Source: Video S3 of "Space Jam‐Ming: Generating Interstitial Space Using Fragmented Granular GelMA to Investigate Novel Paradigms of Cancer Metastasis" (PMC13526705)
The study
The authors pack fragments of gelatin methacryloyl (GelMA) hydrogel into a scaffold with gaps between the fragments, culture cells in the gaps, and examine how scaffold stiffness and adherent-to-suspension transition (AST) factors affect growth and movement.

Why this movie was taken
It belongs to live imaging of HEK293A-4AST TetR cells, which express four AST factors (IKZF1, BTG2, NFE2, IRF8) when doxycycline is present. Cells were seeded singly, cultured for 5 days, given doxycycline for 48 h, then returned to doxycycline-free medium for 48 h. The text cites this video for the period after doxycycline removal, but the exact start and end are not stated. Single greyscale panel, apparently oblique brightfield, with no fluorescent marker visible; the textured background includes the gel. Two red arrows are drawn at the same positions in the first and last frames. Whether the scaffold is soft (2.9 kPa) or stiff (13.3 kPa), which part of Video S3A–C this is, the frame interval and the scale are not given.

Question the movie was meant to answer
What do the cells in the scaffold gaps do over time once doxycycline is withdrawn, and does anything change at the arrowed places?

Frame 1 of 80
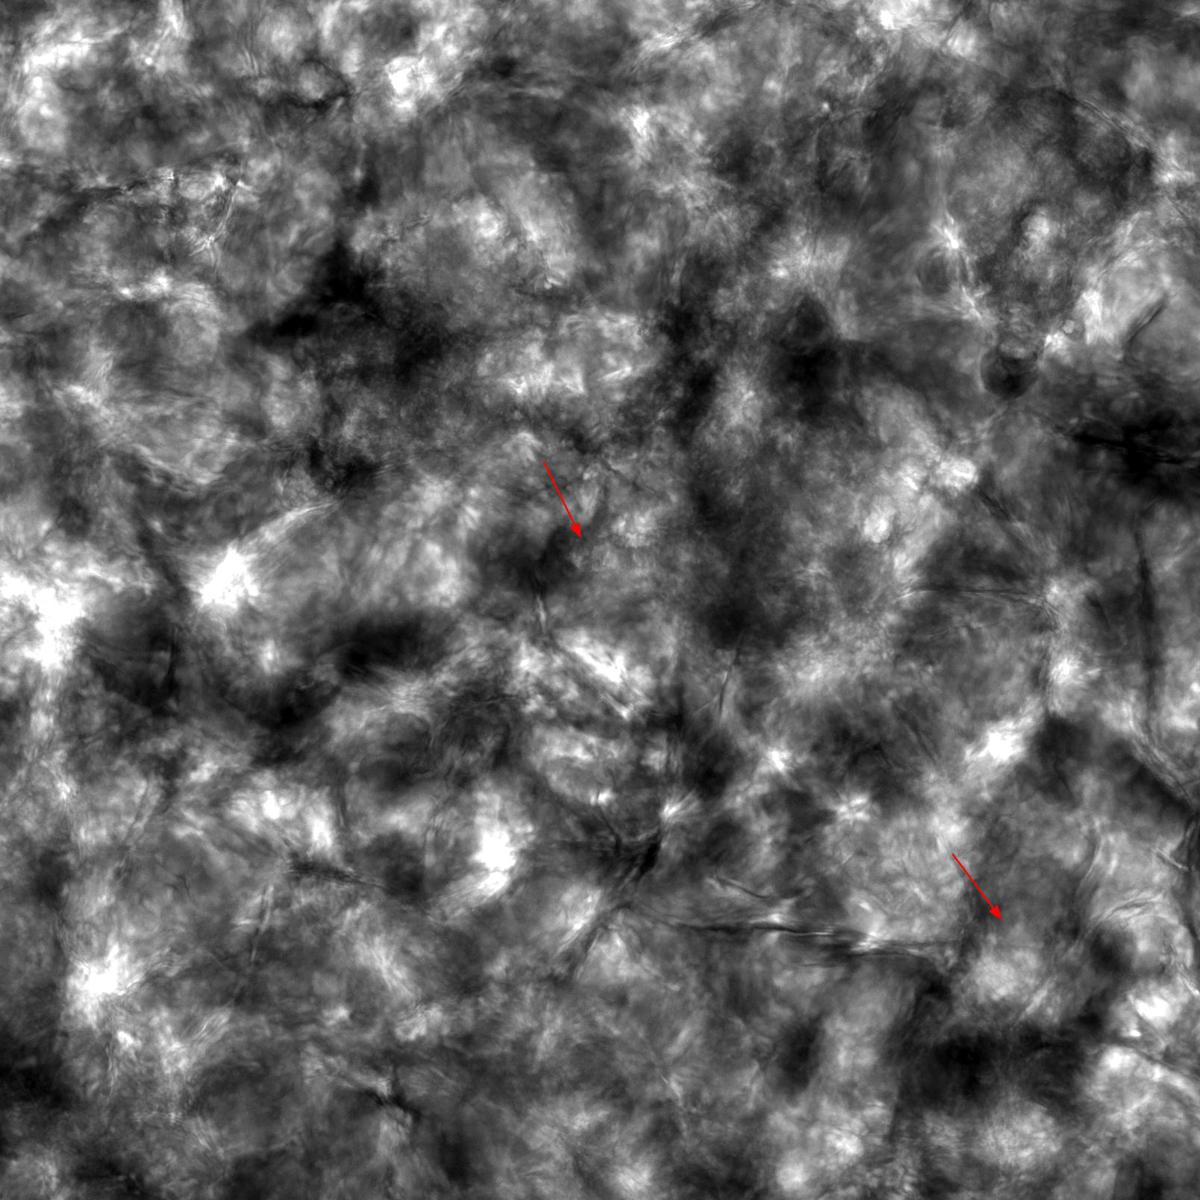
The system is a packed bed of GelMA fragments whose gaps act as artificial interstitial space for HEK293A cells. GelMA is gelatin-derived and keeps integrin-binding motifs, so an adherent cell can grip a fragment wall, spread and pull on it. In other work, the four AST factors lower integrin and matrix gene expression and weaken YAP–TEAD signalling, so cells round up and detach while staying alive. Here TetR should shut the transgenes off once doxycycline is gone, but the proteins and the depleted adhesion machinery would recover only as they turn over. The movie therefore probes whether cells released into the gaps settle, re-attach, divide or keep moving.

At this moment the scaffold dominates: fine wrinkles and long creases probably mark fragment surfaces and the seams between them, with refraction through the thick gel producing most of the contrast. A smooth, sharply rimmed round body, with a fainter one nearby, lies among fragments away from both arrows and could be a rounded, weakly attached cell, though one still frame cannot exclude a bubble or gel feature. No spread cell or colony can be identified with confidence, and neither arrow tip shows a distinct cell yet. Adhesion state and transgene shut-off cannot be read directly without a marker.

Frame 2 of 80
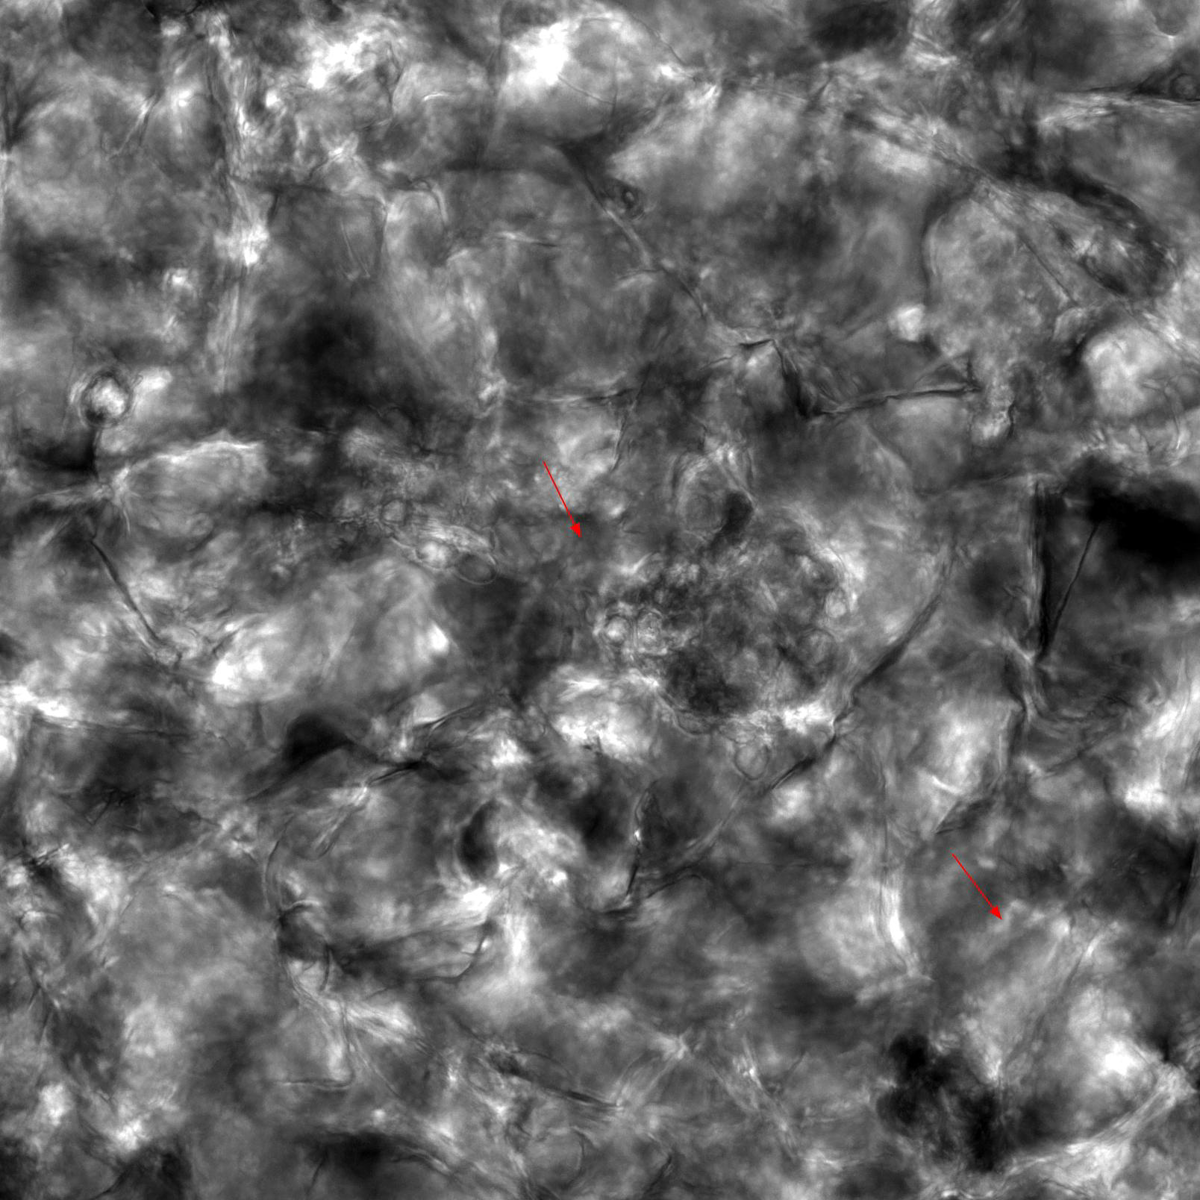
A compact colony now comes into view beside the upper arrow tip, lodged among the fragments: many small, round-edged bodies pack into a lumpy mass. It probably grew from one or a few seeded cells, with daughters held together by the gel walls and by cell–cell contacts. It did not form during this interval. The fine seams change all at once while the broad shading of the bed still matches after a shift of about one and a half cell diameters, so this is most likely the same region at another focal depth, and frame 1 cannot serve as a baseline for movement or growth.

A few smooth, rounded bodies lie singly or in a short group across from the colony, on the other side of the upper arrow tip. They could be cells shed from it, as expected if AST-weakened adhesion persists after doxycycline withdrawal, but no detachment is seen. A sharply rimmed, bright round cell also sits alone above a long seam far from the colony, on the side of the upper arrow. The lower arrow tip still shows no distinct cell, and the dark round body noted earlier cannot be followed into this view.

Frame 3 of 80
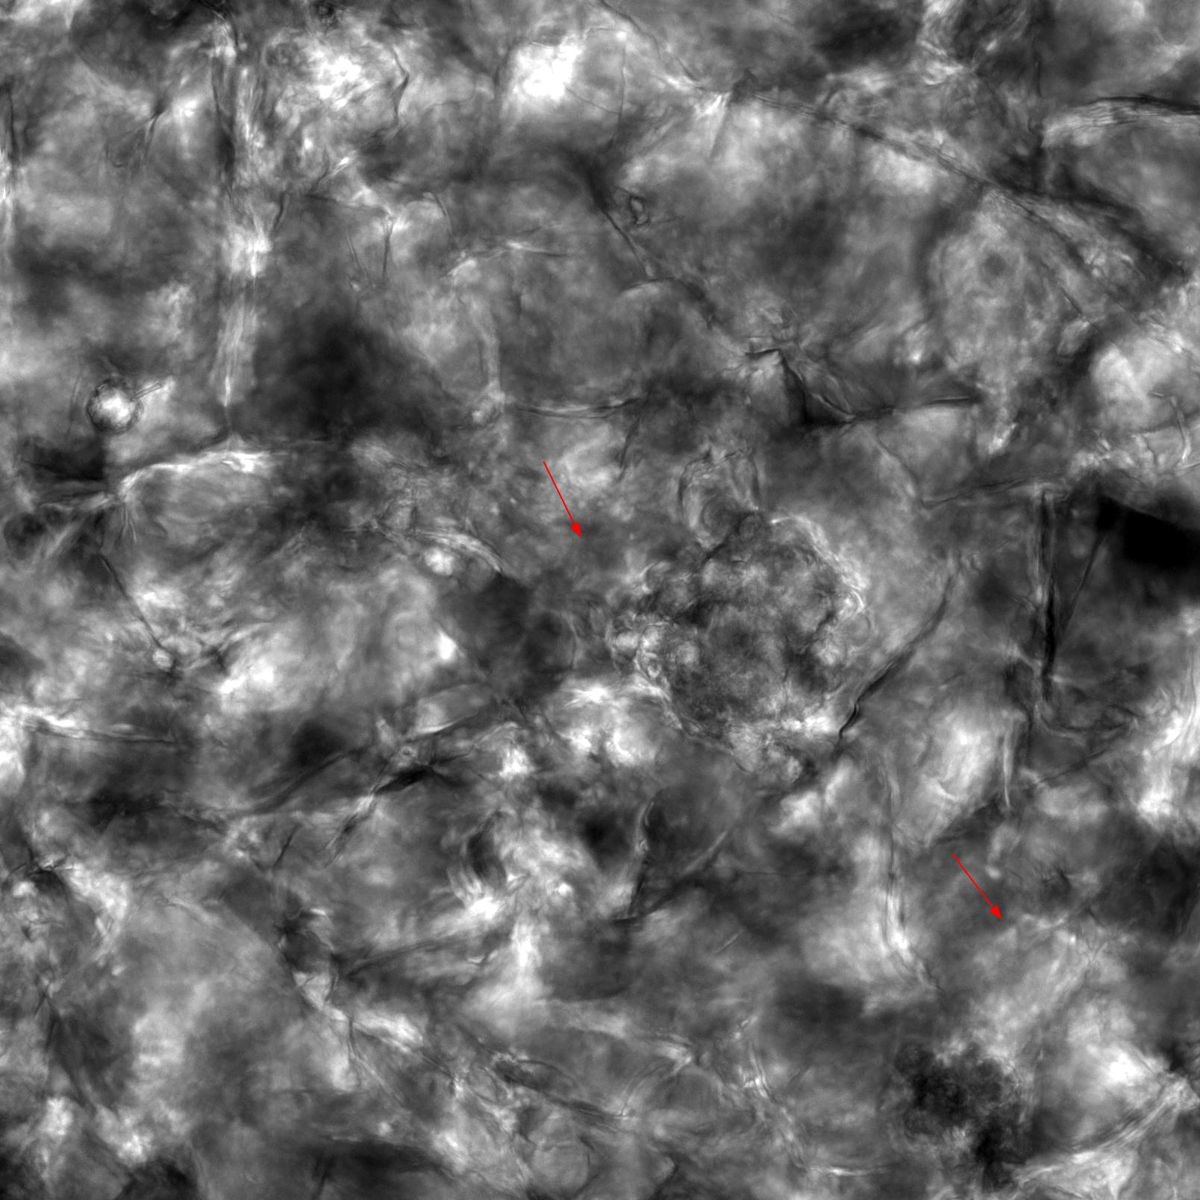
The colony beside the upper arrow stays lodged in its gap, as expected if daughter cells cling to one another and the fragments cage them. Its outline now looks rounder and more continuous, but individual cells are harder to pick out. Compaction by cell–cell adhesion could do this, but seams across the whole bed sharpen or fade at the same time, so a shift in focal depth is the simpler explanation. The main fragments keep their places, so the colony can be followed from here.

The thin-rimmed oval body across from the colony and a round one at its lower edge are no longer distinct, while a bright neighbour of the former persists. Weakly attached cells could have drifted off, but loss of focus explains this equally well, and no path is visible. Beyond the lower arrow tip, a dark mass looks more granular and may be a second colony at another depth. Nothing yet shows re-attachment or spreading after doxycycline withdrawal.

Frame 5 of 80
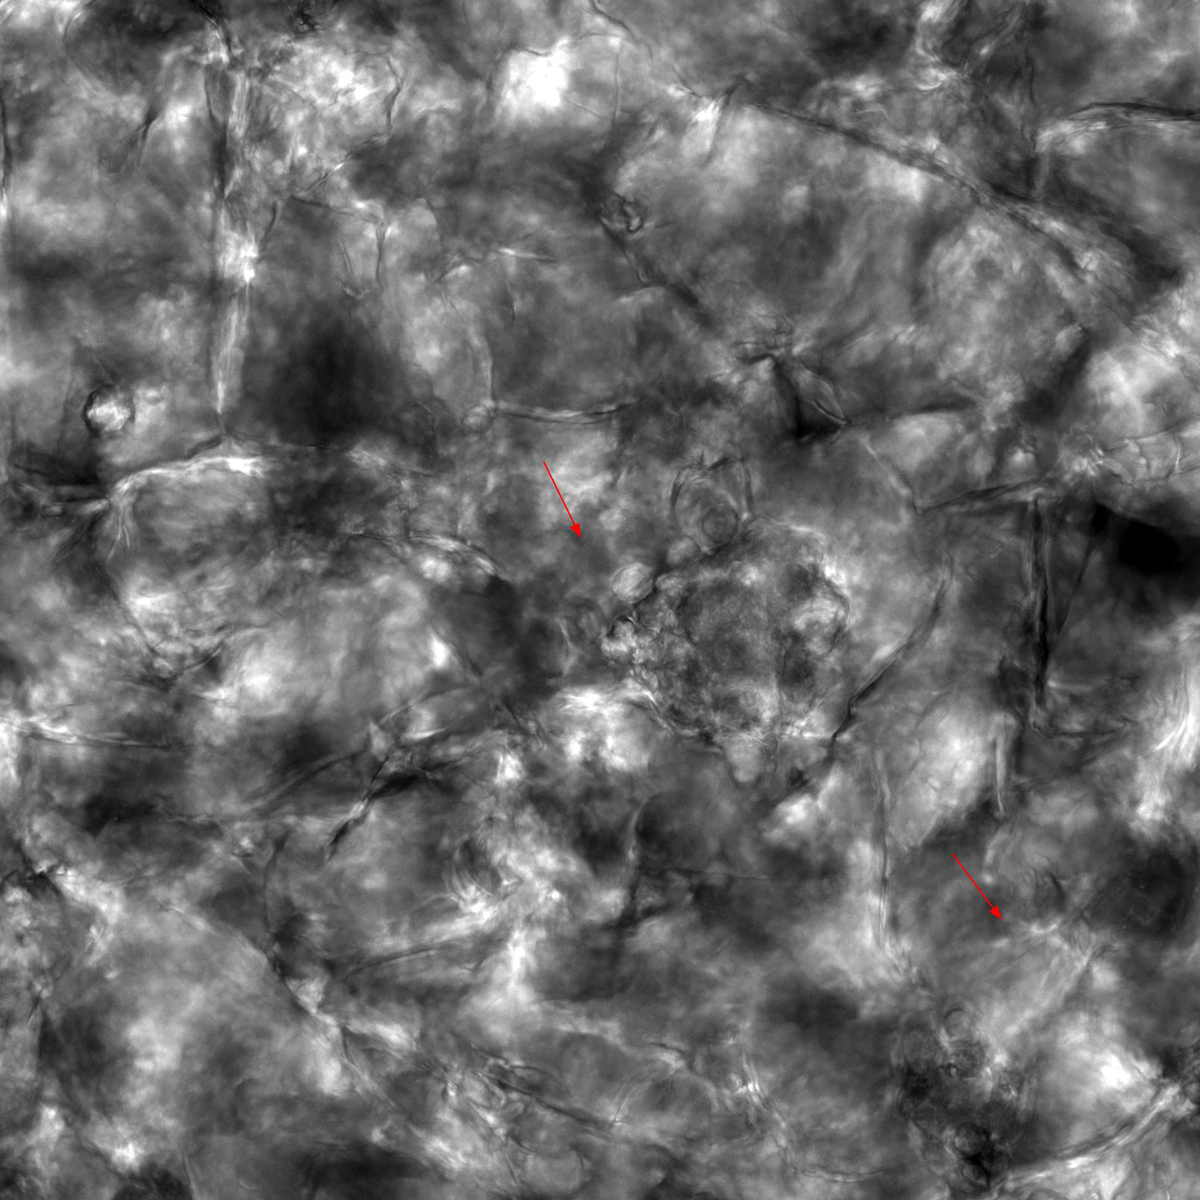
The colony beside the upper arrow stays caged in its gap, but its margin now reads as separate rounded cells rather than a smooth rim. On the side facing the arrow tip, a smooth round cell becomes distinct over two successive frames, with a smaller one beside it, and a blunt lobe stands out at the colony's far end. Cells that bulge this way probably hold their neighbours more firmly than the gel, as expected if adhesion lost under the AST factors has not yet recovered; rounding for division or blebbing could look similar. Focus is still shifting across the bed, so these cells may only have come into view, and none separates from the colony.

The dark mass beyond the lower arrow now shows small round outlines along its upper edge, which strengthens the case for a second colony. Round bodies that appeared briefly in a gap between the two arrows are already indistinct again, so they cannot be counted as migrating cells. No cell flattens onto a fragment.

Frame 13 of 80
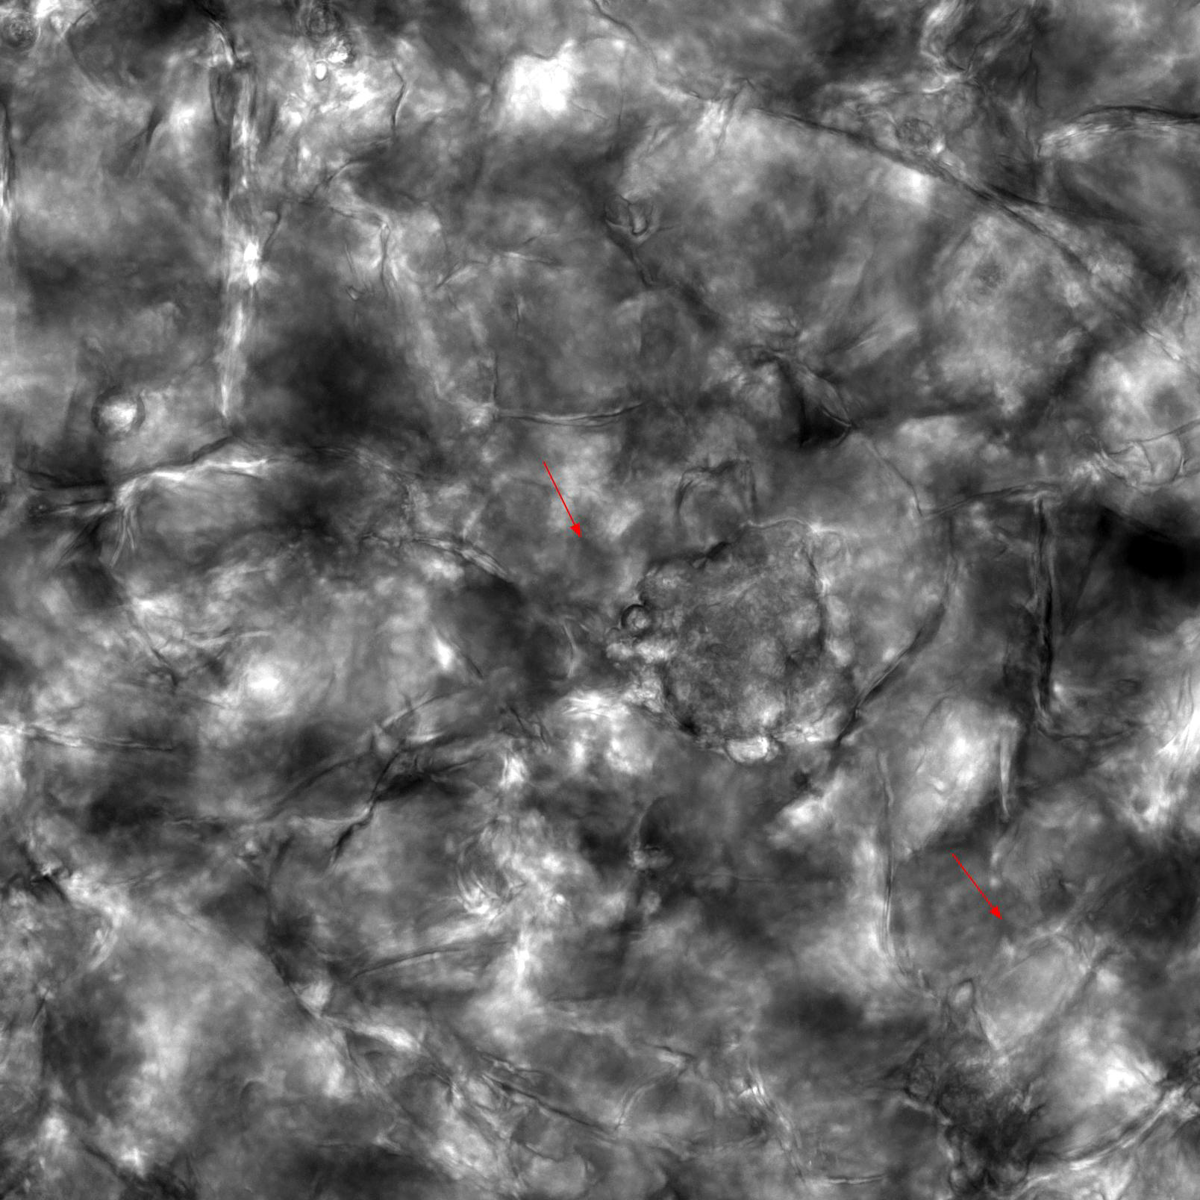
The colony beside the upper arrow is rearranging its surface while staying in the same gap. The two smooth cells bulging toward the arrow are no longer distinct, and a smaller, dark-rimmed round body replaces them at that edge midway and stays. On the opposite flank, a bright round body bulges out (frame 7), then lengthens and flattens against the colony into a smooth finger that is clearest at frame 12. A deformable surface cell or large bleb squeezed between its neighbours and the free gap would change shape this way with little grip on the gel. The blunt lobe at the far end draws in only at the end. Seams nearby keep much the same sharpness, so focus explains less than before. The colony shows no clear growth.

Away from it, a round body beside a fragment seam stays put throughout, neither spreading nor drifting. Other small round bodies near a seam junction between it and the colony appear only briefly, with no path linking them. The probable second colony beyond the lower arrow remains dark and granular, its small round outlines coming and going, and no distinct cell occupies either arrow tip.

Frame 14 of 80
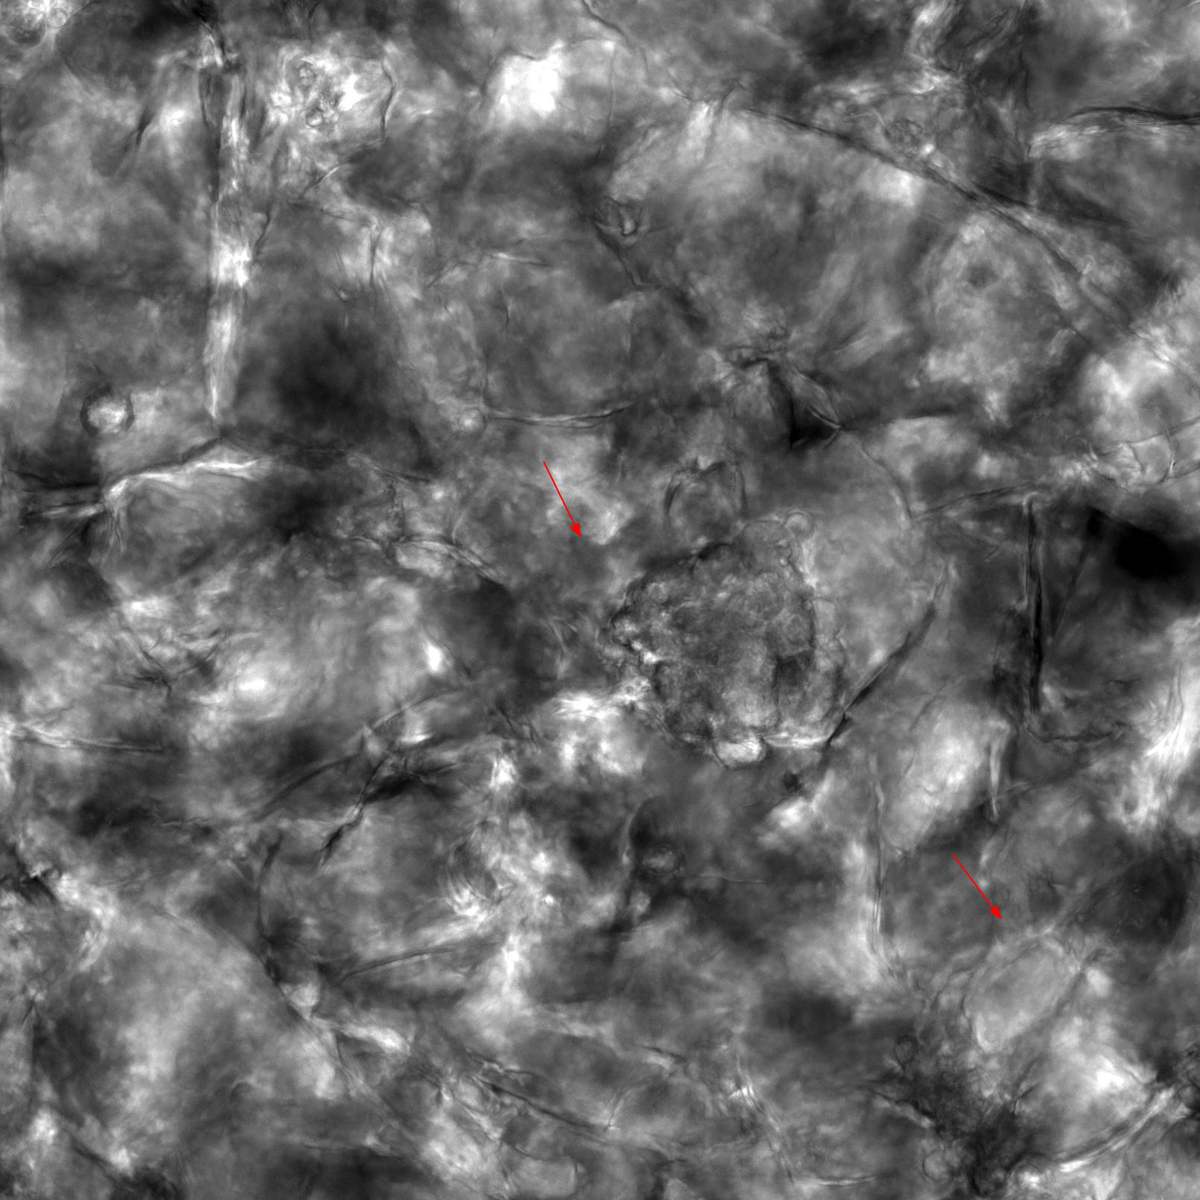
The colony beside the upper arrow keeps its place among the fragments while its surface cells change. The dark-rimmed round body on the side facing the arrow is no longer distinct, and a small, smooth round body now bulges from the opposite upper shoulder. Surface cells held mainly by their neighbours could round up, bleb or slide along the margin this way, but no path links the two bodies, so they should not be read as one migrating cell. The colony's interior also looks lumpier, which a small focus change could explain, and there is no clear growth.

Fragments, colony and the lone round body by the seam all shift together by a similar small amount. This is drift of the bed or stage, not cell traction or migration, and it leaves that body still stationary relative to the gel. Near the top of the field, a patch of small rounded outlines becomes clearer and may be another cell cluster. Neither arrow tip gains a distinct cell, and no cell visibly spreads.

